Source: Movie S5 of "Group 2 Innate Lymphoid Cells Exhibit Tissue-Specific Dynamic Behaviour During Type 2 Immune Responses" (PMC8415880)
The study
The authors use intravital microscopy in anaesthetised CD2-GFP/IL-13-tdTomato double reporter mice to film ILC2s and T cells in gut and lymphoid tissues, with or without a helminth stimulus.

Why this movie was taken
It films the small bowel mucosa 5 days after infection with the worm Nippostrongylus brasiliensis (label "Nippo 5 dpi"), in an externalised bowel loop. Green is CD2 (T cells); red is the IL-13 reporter; red without green marks IL-13+ ILC2s, and red plus green would mark IL-13+ T cells (Th2). Blue is labelled collagen (second harmonic signal). There is a single panel: the recording is shown without tracks and with tracks; red lines labelled "IL-13 cell tracks" are software-drawn paths, not structures. Z depth 30 µm; one stack every 40 s or less; playback 10 fps. Scale bar 50 µm. The printed clock reads 0 in the first frame and 28 min in the last; it probably restarts for the tracked version (not confirmed). No uninfected comparison is labelled in the frames seen.

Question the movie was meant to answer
How do IL-13+ cells and CD2+ cells behave over time in the infected small bowel mucosa?

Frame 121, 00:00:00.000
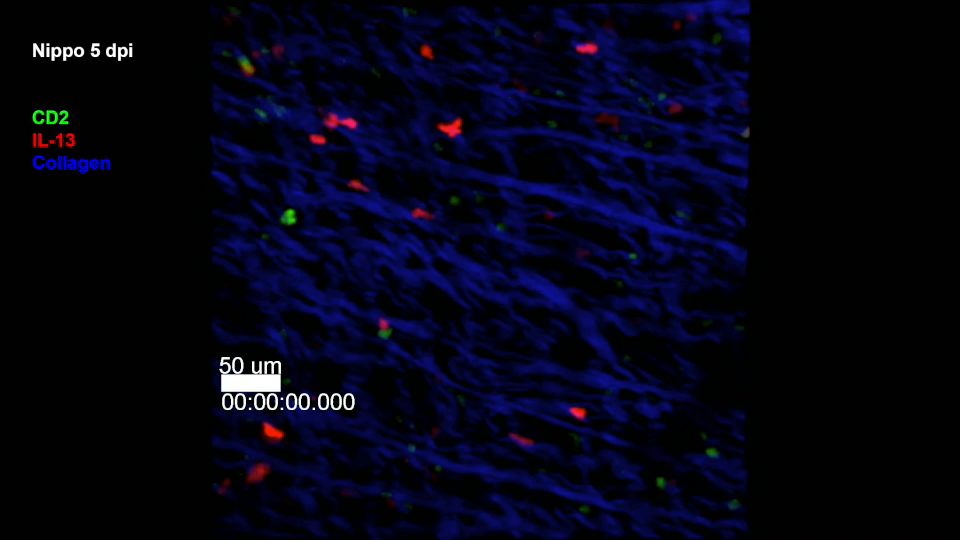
The small bowel wall is responding to *Nippostrongylus*, whose larvae reach the gut about three to four days after infection. In other work, tuft cells sense the worms and release IL-25, which together with other signals drives ILC2s to make IL-13; IL-13 then acts on epithelium and smooth muscle to promote goblet cell mucus, more tuft cells and worm expulsion. Antigen-specific Th2 cells usually add to this later, so at day 5 ILC2s should be the main IL-13 source.

The frame fits that: some twenty cells carry the IL-13 reporter, most without CD2, as expected of ILC2s. They sit singly or in small groups in a matrix of roughly parallel collagen bundles, probably deep lamina propria or submucosa, as no villi or crypts are evident. Several are elongated along the fibres and one is branched, suggesting cells squeezing or probing through the matrix, though shape alone cannot prove migration. CD2+ T cells are mostly smaller, rounder and dimmer, some perhaps deeper. One IL-13+ cell abuts a CD2+ cell, and another pair of signals overlaps, either a Th2 cell or two cells stacked in depth. The reporter shows the IL-13 programme is on, not secretion. The movie will test whether these cells patrol, stay put or meet T cells.

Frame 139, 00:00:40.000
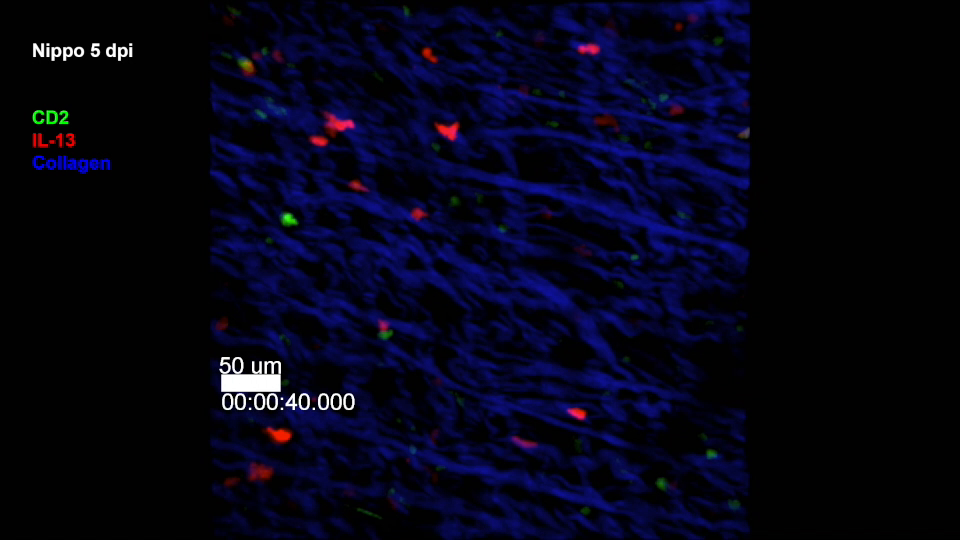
IL-13+ ILC2s are actively remodelling their shape within 40 s, which suggests they are motile rather than simply lodged in the matrix. The collagen bundles barely shift, so tissue drift explains little of this. The clearest case is the bright cell near the scale bar: its body advances about 7 µm along the fibre direction and rounds up, leaving a narrow tail behind. That polarity resembles amoeboid crawling, probably driven by actin at the front and actomyosin contraction at the rear. The branched cell rearranges its projections with little net movement, an elongated cell nearby becomes compact, and two adjoining cells now look like one irregular mass. These look like probing.

Another IL-13+ cell appears at the edge of the field, having probably moved in from the side or from another depth; reporter induction would take far longer.

The brightest CD2+ T cell changes outline but stays put, and the abutting IL-13+/CD2+ pair holds together, though one interval cannot show a functional contact. A straight CD2+ streak about 25 µm long shows in this stack only, as expected if a cell in a blood vessel swept past during the scan.

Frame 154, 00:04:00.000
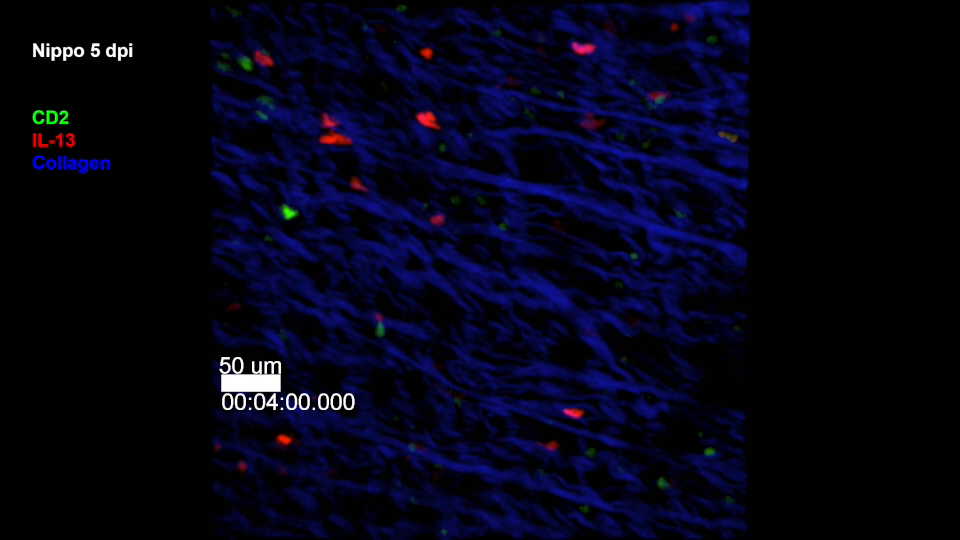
IL-13+ ILC2s are crawling through the matrix, but not all of them. Among similar neighbours, some advance about 15 µm and others about 20 µm along the fibres in 200 s, roughly 5–7 µm/min, while several others stay put.

The branched cell shows how they move: it pushes out a lobe, becomes two-lobed, then shifts its body into the new lobe and leaves a shrinking tail. Its earlier probing therefore became travel, consistent with amoeboid migration. Collagen stays nearly still, so these are real displacements, probably guided by gaps between bundles. The irregular mass below the scale bar resolves by 1 min 20 s into two ILC2s, which part and then dim, probably as they leave this depth.

The overlapping signals near the edge prove to be one CD2+ and one IL-13+ cell, so that was not a Th2 cell. The ILC2 slides around the T cell but does not leave it: by 4 min they still lie within about 3 µm. Elsewhere an IL-13+ cell crawls up to a CD2+ cell by about 2 min and overlaps it, and the abutting pair persists, though depth overlap could mimic contact. The brightest T cell keeps reshaping almost in place.

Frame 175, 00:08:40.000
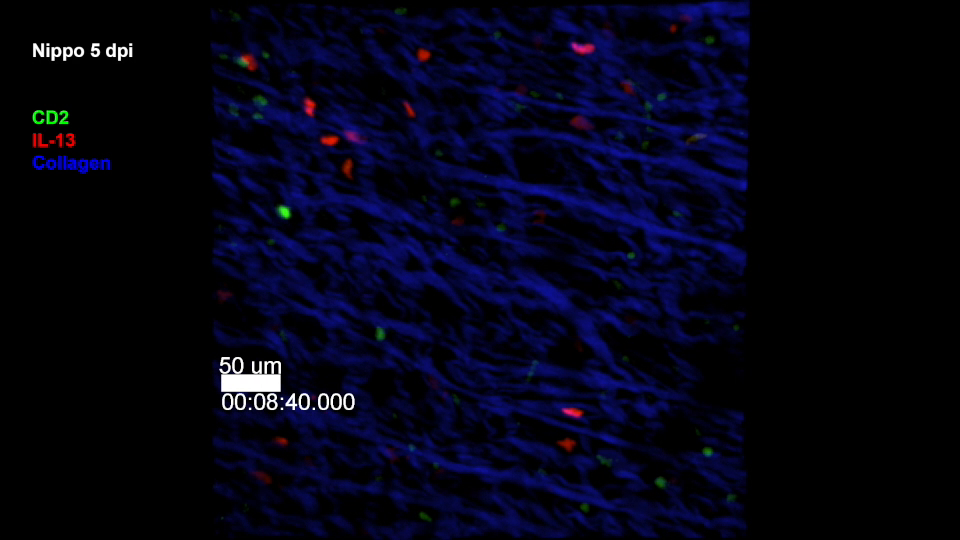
The IL-13+ ILC2s patrol in a stop-and-go pattern. One near the centre of the cluster sits still for over two minutes, then stretches toward its neighbours, pulls in its rear and ends about 15 µm away, peaking above 10 µm/min. A neighbour sheds its drawn-out shape and travels about 20 µm, while others barely move, so paused cells are probably only between bouts. The fastest newcomer enters from the edge below the scale bar and crosses nearly 50 µm along the fibres, about 10 µm/min.

The long ILC2 in the cluster resolves into two bodies. Two overlapping cells parting explains this better than division, since no mitotic rounding came first. The large bright ILC2 shifts about 16 µm and thins to a sliver, probably squeezing through a gap or leaving this depth.

Contacts with T cells vary in length. The abutting pair loses its IL-13+ partner by 5 min 20 s while the CD2+ cell stays, and another ILC2 leaves a T cell after about four minutes; the ILC2 at the upper edge never moves more than a few micrometres from its T cell and overlaps it again from 8 min. A signal equally bright for both markers crawls about 27 µm as one unit, changing shape, so it may be a Th2 cell, or an autofluorescent cell.

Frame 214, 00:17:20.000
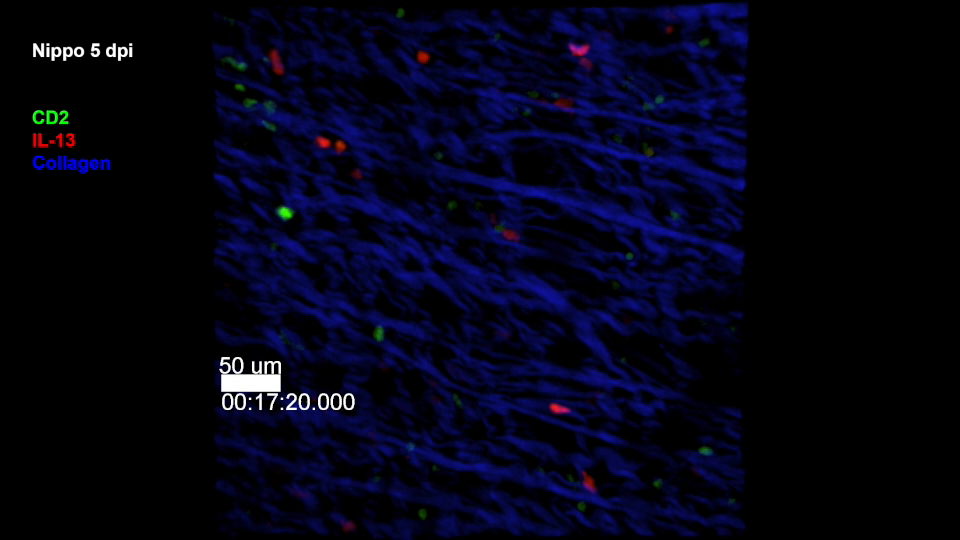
IL-13+ ILC2s keep patrolling the matrix, and some now come together. One in the upper cluster climbs steadily across the collagen bundles at about 5 µm/min until it meets a second ILC2; by 15 min their signals merge. Two neighbours close from roughly 30 to 16 µm and stay side by side, and another crosses about 35 µm to settle against a sedentary, crescent-shaped ILC2. Shared chemokine cues could draw them in, but shared paths through the matrix would look similar. The fast ILC2 below the scale bar pauses for about two minutes, then runs on towards the lower edge of the field; another lower down waits almost three minutes, then sets off near 10 µm/min. The small round ILC2 still has not moved, and the thin one vanishes within 40 s, probably into another depth.

T-cell encounters here last minutes. A dim ILC2 travels about 45 µm, reaches a CD2+ cell by about 14 min, crosses it and at 17 min 20 s still touches its far side. The ILC2 at the upper edge keeps to its T cell until nearly 11 min, then pulls away. Those double signals were separate cells. The compact signal with both markers differs: it crawls another 40 µm or so as one unit and parks beside a CD2+ cell, so a Th2 or autofluorescent cell remains possible. The brightest T cell only reshapes.

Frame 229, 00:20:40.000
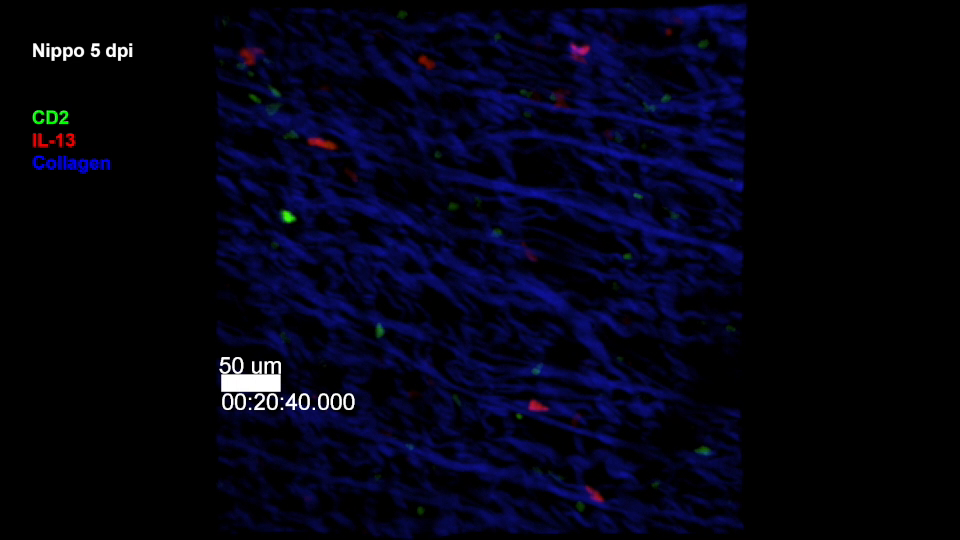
The IL-13+ ILC2s are still gathering, pausing and dispersing. The two side-by-side ILC2s finish closing their gap of roughly 15 µm and by 20 min lie end to end as one drawn-out signal along the fibres. Contact is likely, though overlap in depth could look the same; a shared matrix gap could bring them together as well as a local cue.

The ILC2 that crossed a CD2+ cell stays within about 2 µm of it until 18 min 40 s, then narrows and slides some 25 µm away, leaving the T cell in place after an encounter of nearly five minutes. A second, dimmer IL-13+ cell touches the same T cell meanwhile and fades. The cell carrying both markers also disappears by 20 min, after some five minutes beside its CD2+ neighbour. A lower ILC2 nearly pauses, then stretches and covers most of its roughly 18 µm in the last 80 s. One near the T-cell group crawls about 20 µm and becomes irregularly lobed.

The small round ILC2 has elongated but shifted only about 5 µm, so it is not inert. The brightest T cell stays almost in place, but smaller CD2+ cells rearrange and one newly appears, so some T cells probably move too, within or between depths.

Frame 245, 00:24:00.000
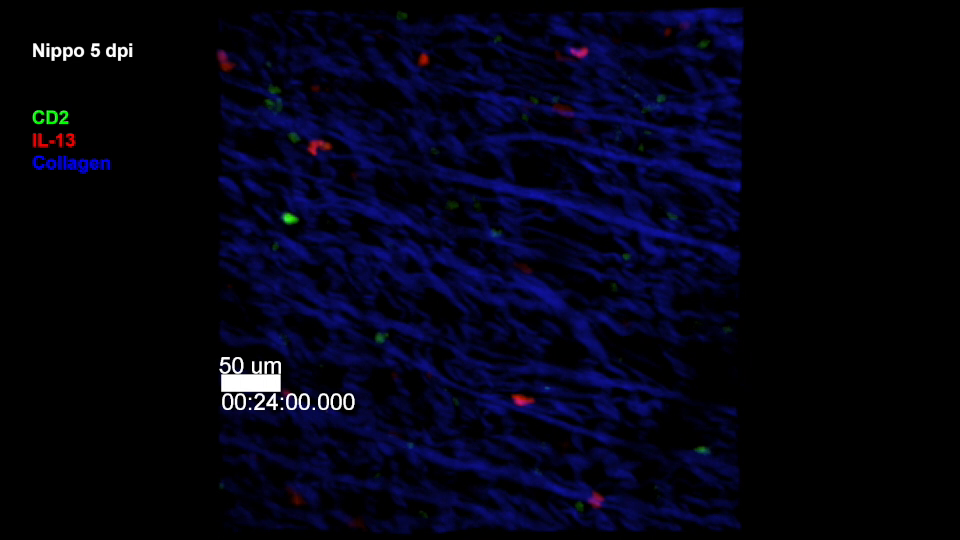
IL-13+ ILC2s continue to turn over at this depth, with crawling cells arriving, leaving and changing grip on the matrix. One near the edge advances about 20 µm over the interval (roughly 6 µm/min) and starts to leave the field. Another brightens into view below the scale bar over two to three minutes and shifts about 10 µm, probably climbing in from another depth rather than newly switching on the reporter.

The merged ILC2 signal holds its place but, after about two minutes, buckles from a straight rod into a lobed arch. The association has therefore lasted over three minutes, still without resolving one cell from two. A lower ILC2 glides about 13 µm along the fibres, while a dim, slender one rounds up, crosses about 15 µm and stretches along the bundles again.

The brightest T cell remains in place. Two small CD2+ signals vanish within 40 s, so the CD2+ "arrival" noted earlier may reflect brief passage through this depth, or possibly blood flow, rather than T-cell crawling.

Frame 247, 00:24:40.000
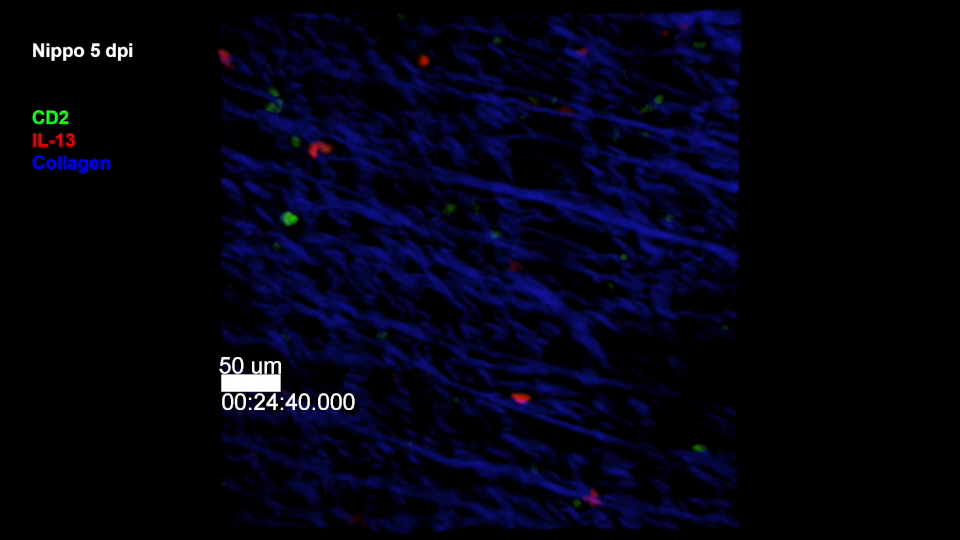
The main change over these 40 s is probably a small shift of the gut wall in depth rather than coordinated cell departure. Collagen fades toward one lower corner just as an IL-13+ ILC2 near the upper edge dims sharply, the recently arrived ILC2 below the scale bar vanishes and several CD2+ signals weaken. Gut motility or breathing could tilt the bowel loop in this way. Earlier single-interval disappearances, including the two CD2+ signals, are therefore weaker evidence of cell passage, and the newcomer's "climb" into view may have been partly tissue movement.

Some cell activity still stands out. A dim central ILC2 gathers its stretched body into a compact, angular shape and shifts about 7 µm, more than the neighbouring fibres do, consistent with crawling. The bright lower ILC2 smooths its outline without travelling. The merged ILC2 signal remains a curved arch, and the brightest T cell again only reshapes.

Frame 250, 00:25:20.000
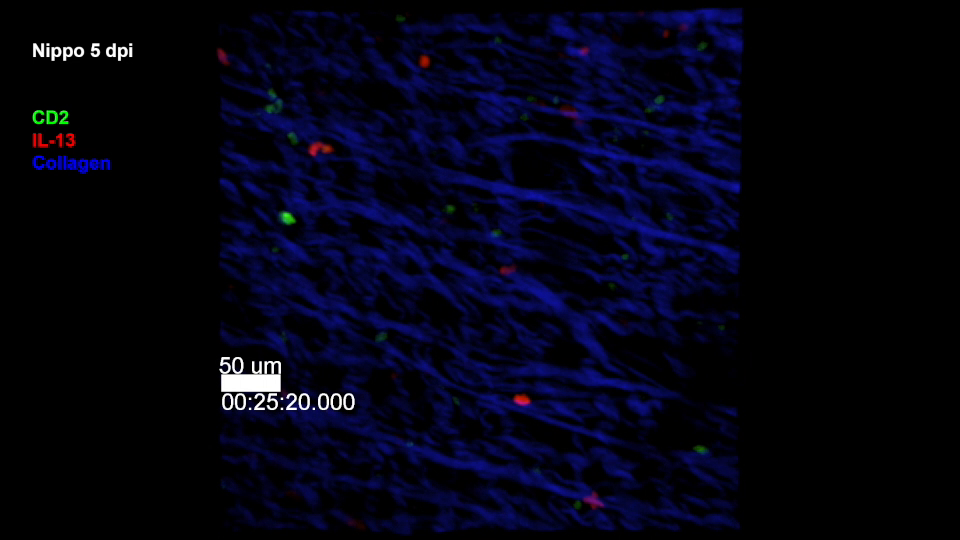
The gut wall seems to have moved again, settling partly back towards its earlier depth. Collagen bundles reappear at the lower corner where they had faded, while an IL-13+ ILC2 near the upper edge and another close to the T-cell group brighten slightly. The ILC2 below the scale bar also reappears, dimly and within about 5 µm of where it was lost. This supports tissue motion as the cause of the earlier shared dimming, rather than a cell crawling away, though the recovery in depth is incomplete.

Against this small movement, the dim central ILC2 travels about 7 µm and stretches from a compact, angular body into an elongated one, more than nearby fibres shift, so it is probably continuing its crawl. The lowest bright ILC2 stays put but becomes star-shaped with short projections, consistent with probing, while the ILC2 above it rounds up. The merged ILC2 signal keeps its arch, with two lobes but no separation. The brightest T cell again only reshapes.

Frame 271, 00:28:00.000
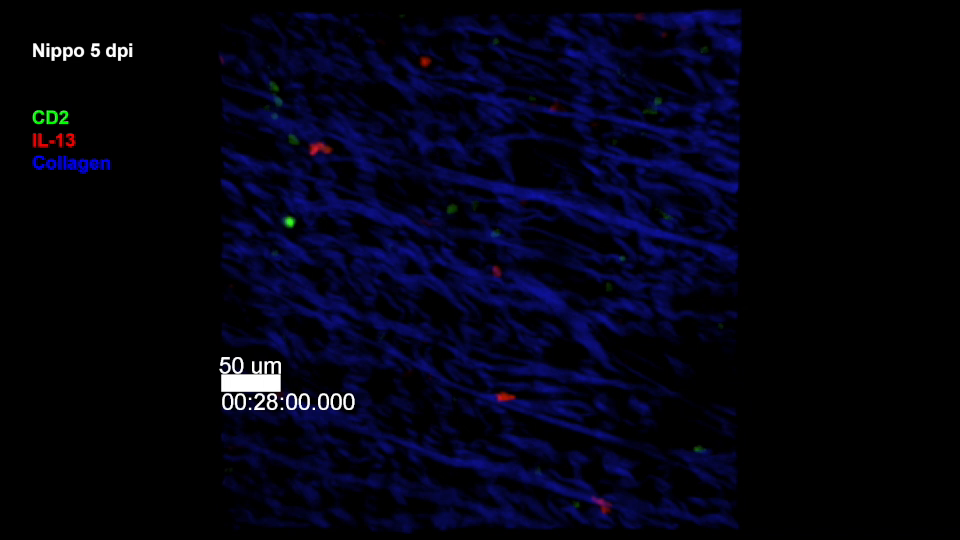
IL-13+ ILC2s end the recording still alternating pauses with short crawling steps. The bright lower ILC2 stays rounded until about 26 min, then stretches along the fibres and moves about 14 µm, mostly within one 40 s interval (near 13 µm/min), before stopping again. The dim central ILC2 completes its step by pulling its rear into the leading end, becoming a compact oval, and then pauses. The lowest ILC2 withdraws its star-like projections, bends into two lobes and shifts about 8 µm away from a CD2+ cell that stays put.

The merged ILC2 signal has now held its place for about eight minutes without separating. The brightest T cell elongates, becomes two-lobed and rounds up almost in place, so it is active but confined.

The ILC2 below the scale bar brightens until 26 min 40 s, then fades with several other IL-13+ and CD2+ signals, perhaps through another tissue shift. Over 28 minutes the movie supports ILC2 patrolling with T-cell encounters that last from a few minutes to about eleven, but cannot show that infection caused either.

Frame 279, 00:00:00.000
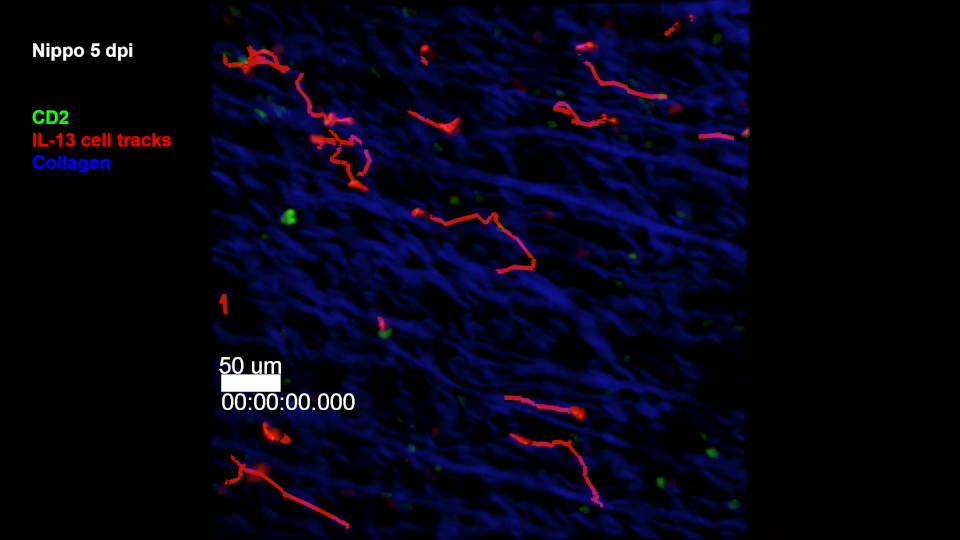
This is not a new biological interval: the recording has restarted with each tracked IL-13+ cell's path drawn in advance, so the cells seem to jump back rather than migrate. The paths show how unequal ILC2 patrolling was. The small round ILC2 has only a stub of about 10 µm, so it stayed confined. The bright lower ILC2 made a nearly straight run of about 65 µm along the fibres, and a path of some 120 µm running almost straight to the lower edge fits the fast ILC2 that crossed below the scale bar.

Two paths end where the dim central and lowest ILC2s finished, so these cells probably covered roughly 165 and 110 µm, averaging about 6 and 4 µm/min over 28 minutes. That average includes pauses, fitting the stop-and-go bouts seen earlier. Both turn sharply across the bundles, so collagen may bias direction but does not confine the cells; my earlier idea of guidance by gaps holds only in part. Looped, overlapping paths in the upper clusters suggest local searching, though tracking software can swap identities there. T cells carry no paths, so their motility cannot be compared directly.

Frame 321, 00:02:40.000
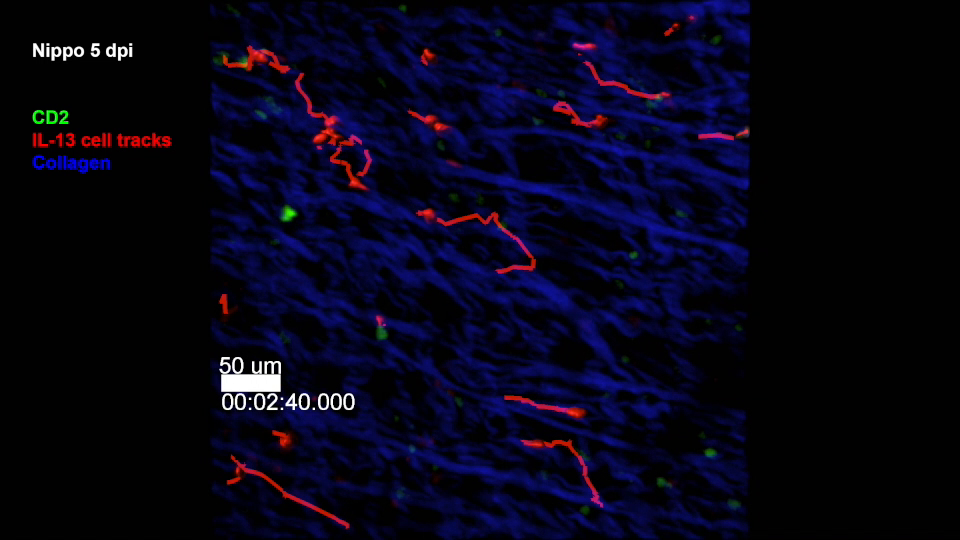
The replay links the long paths to real cells: the IL-13+ ILC2s are starting their patrols at the predicted ends. It repeats the first 160 s, so it is not independent evidence. The dim central ILC2 hardly moves for over a minute, then broadens and advances about 8 µm, slower than its average over the whole path. The lowest ILC2 slides about 12 µm along the fibres, near its average, so the two cells' slow and fast phases are not synchronised. The branched ILC2 also waits, then shifts its body into two lobes along its path, while the ILC2 near the scale bar first rounds up and then moves about 10 µm.

The irregular mass splits into two ILC2s that dim, although a path crosses its position, so that path cannot simply be assigned to it. The abutting ILC2–T cell pair persists, both cells reshaping slightly; this early association outlasts a chance passing, but depth overlap remains possible. The brightest T cell again only reshapes.

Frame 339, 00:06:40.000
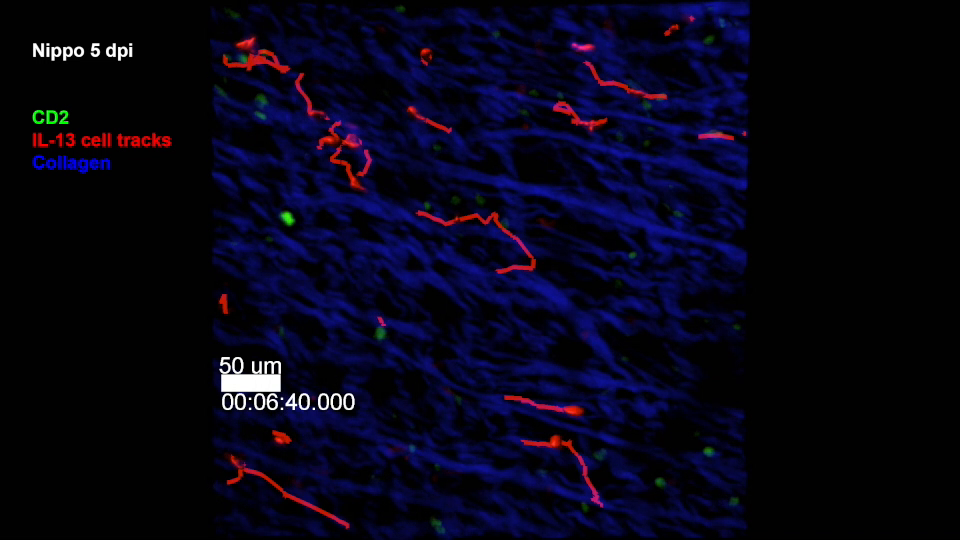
The IL-13+ ILC2s patrol at different tempos over these replayed minutes. The dim central ILC2, slow at first, now crawls steadily about 23 µm (nearly 6 µm/min), stretching so thin along the fibres that its drawn path almost hides it. The lowest ILC2 covers about 20 µm and ends rounded, while the bright lower one becomes oval but hardly leaves the start of its 65 µm run. Long paths are therefore built from pauses and bouts that each cell times separately.

The two-lobed ILC2 gathers into one body, stalls for about two minutes, then slips to its path's end and shrinks, probably leaving this depth; its short path may reflect time in view rather than low motility. In the upper cluster, one ILC2 moves away about 14 µm along its path as another body separates.

The abutting ILC2–T cell pair weakens: the IL-13+ partner fades beneath its stub while the CD2+ cell remains. The brightest T cell again reshapes in place.

